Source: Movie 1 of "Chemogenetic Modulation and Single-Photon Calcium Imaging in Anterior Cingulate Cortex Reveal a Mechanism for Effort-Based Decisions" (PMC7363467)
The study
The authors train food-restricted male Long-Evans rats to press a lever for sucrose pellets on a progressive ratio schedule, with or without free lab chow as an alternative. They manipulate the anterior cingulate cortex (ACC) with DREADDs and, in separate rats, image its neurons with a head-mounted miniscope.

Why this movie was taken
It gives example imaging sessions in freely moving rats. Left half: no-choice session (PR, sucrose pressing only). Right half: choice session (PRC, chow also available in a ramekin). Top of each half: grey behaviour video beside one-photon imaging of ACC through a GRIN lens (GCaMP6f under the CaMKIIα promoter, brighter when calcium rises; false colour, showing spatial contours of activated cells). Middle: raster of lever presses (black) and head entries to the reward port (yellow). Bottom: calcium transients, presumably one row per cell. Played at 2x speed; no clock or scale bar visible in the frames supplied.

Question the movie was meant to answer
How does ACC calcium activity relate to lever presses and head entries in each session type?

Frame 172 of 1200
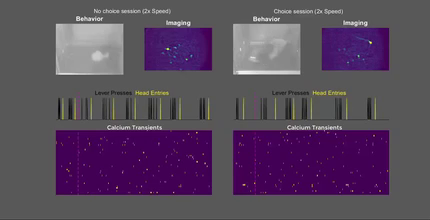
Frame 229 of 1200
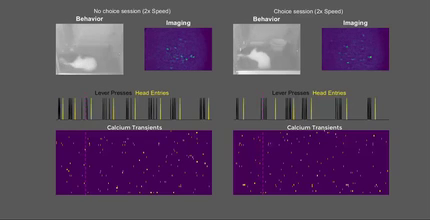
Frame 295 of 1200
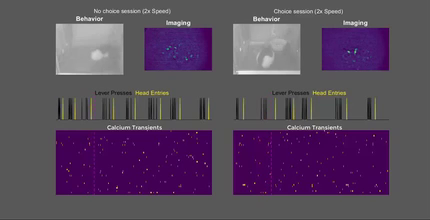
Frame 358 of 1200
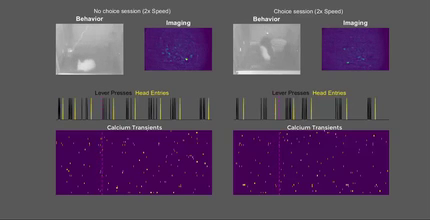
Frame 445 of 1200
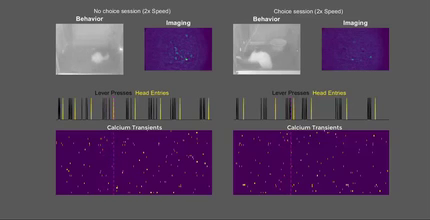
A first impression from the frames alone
A peripheral cell follows front-going turns from the port but not rear-going ones. The cell is strong at choice departures toward the front (seen at 172, 514, 919-958, 1163) and lights, sometimes weakly, at no-choice ones. It stays dark when the rat leaves toward the rear (choice 347; no-choice 81, 693, 841). Leaving reward is common to both turn types, so a simple disengagement signal fits poorly. Direction of turn, head direction or the planned route fits better. It stays lit into travel, so a route or next-goal signal is also possible.

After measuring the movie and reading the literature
Brain cell tells apart two ways of leaving
In one rat's anterior cingulate cortex a single cell lit up on all eight clear departures from the reward port by the front of the cage (and on two unclear ones) and on none of six by the back, but one short clip cannot say whether the cell follows route, place or body movement.

The tests that would settle the meaning cannot be run here: full-session tracking, matched left and right turns, other rats, blinded labels. What follows concerns one cell, apparently one rat, two sessions and 16 departures.

After eating, the rat leaves the reward port by swinging either towards the camera (front) or towards the far wall (rear). A cell with a visible process at the edge of the field, found at the same place in both sessions and matching one in Fig 6E/F, is almost silent apart from ten transients. They fall on 10 of 10 front exits and 0 of 6 rear exits. Two front cases are unclear: the clip starts within one, and another mixes directions. Without them the count is 8/8 against 0/6, p=0.00033. Splitting the departures by lamp height alone gives the same table, and no threshold lights a rear exit. Two of 27 cells separate the routes perfectly, where 0.006 is expected. The second prefers rear exits but is dim, and near threshold on one of six. The observation is confirmed.

The meaning is only partly supported. Plain turn direction is weakened by 14 lever-to-port turns with the same rotational sense, all dark, although place and speed differ. General disengagement is contradicted by six dark exits, and a lever-goal code by three dark exits that end at the lever. Front place or heading alone fits poorly: the lamp was front-centre in 20 no-choice frames with the cell lit in 9, though in 66 of 89 choice frames.

Several results go against the route reading too. At no-choice 1081-1095 a front head swing is dark. At choice 641 the response is weak and fades while the head stays front. Amplitude varies six-fold and does not rise with lamp speed. Most onsets come within four frames of the lamp appearing, so a particular bend or posture at the port remains a serious rival. I favour a conjunction of place with action or route at about 50%; the cause is untested.

The source paper aligns imaging to presses and entries and never splits exits by side. Nearest known work is PMC4743997: prefrontal cells, cingulate included, tied to particular paths in an operant arena; ACC trajectory preference is also known (PMC12483505). This is therefore a new case of a known kind. Its use is a caution: activity averaged around presses or entries may include which way the rat turned.

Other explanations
1. A particular body bend or head posture at the port: not excluded, about 30%. For: onset within 0-4 frames of the lamp appearing in 7 of 10. Against: signal persists while the rat holds still (choice 1141-1173), though slow indicator decay explains part of that.
2. Front place or head direction alone: about 10%. For: in the choice session the cell is lit in 66 of 89 frames with the lamp front-centre. Against: only 9 of 20 in no-choice, and dark at choice 661-683; the front-facing descent at the left wall, choice 769-789, is dark.
3. Turn direction alone: about 5%; 14 dark same-sense turns, unmatched.
4. Leaving reward in general: contradicted by 6 of 6 dark rear exits.
5. Imaging artefact (head-tilt focus shift, display gain): about 3%. Against: a lit process, steep rise and slow decay, other cells visible at the same moments, another cell favouring rear exits.
6. Chance selection: about 2%; p about 0.001 after testing 27 cells, but I chose the departures and labels knowing the trace.

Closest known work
Nearest: PMC4743997 (Onos et al. 2016; passages read). In an operant arena, rat medial prefrontal neurons, sampled across anterior cingulate, prelimbic and infralimbic areas, fire with movement along pathways between levers, some on one segment only; one class shows left/right travel specificity. Same: action conjoined with place or direction. Left as new here: a free choice of exit side from one port, seen in one tracked calcium-imaged cell in two sessions, plus a dim cell of opposite preference.
PMC12483505 (opened): many ACC cells prefer left or right maze trajectories; differs in maze and learned choices.
PMC11070673 (opened): prelimbic cells encode position x run direction, and turning; differs in area and linear track.
PMC5931797 (opened): position decodable from ACC; authors say pure place cannot be separated from actions locked to place.
PMC6192657 (opened): weak movement and location coding in ACC to prelimbic cells.
PMC10319800 (not opened, abstract): turning represented in four other cortical areas.

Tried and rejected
Weakened, not matched: plain turn direction; head direction or front place alone. Contradicted here: general reward disengagement; next goal = lever. Choice larger than no-choice: p=0.056, n=5 versus 5, panel scaling unknown, not claimed. Amplitude follows speed: no. Other front-leaning choice cells (24,30), (31,33), (17,22): imperfect separation or firing elsewhere. The trip after choice 685 passes the ramekin, then goes to the rear-left wall; eating was not verified, so no claim about chow. Seconds not given: no clock, and update cadence does not fix one.

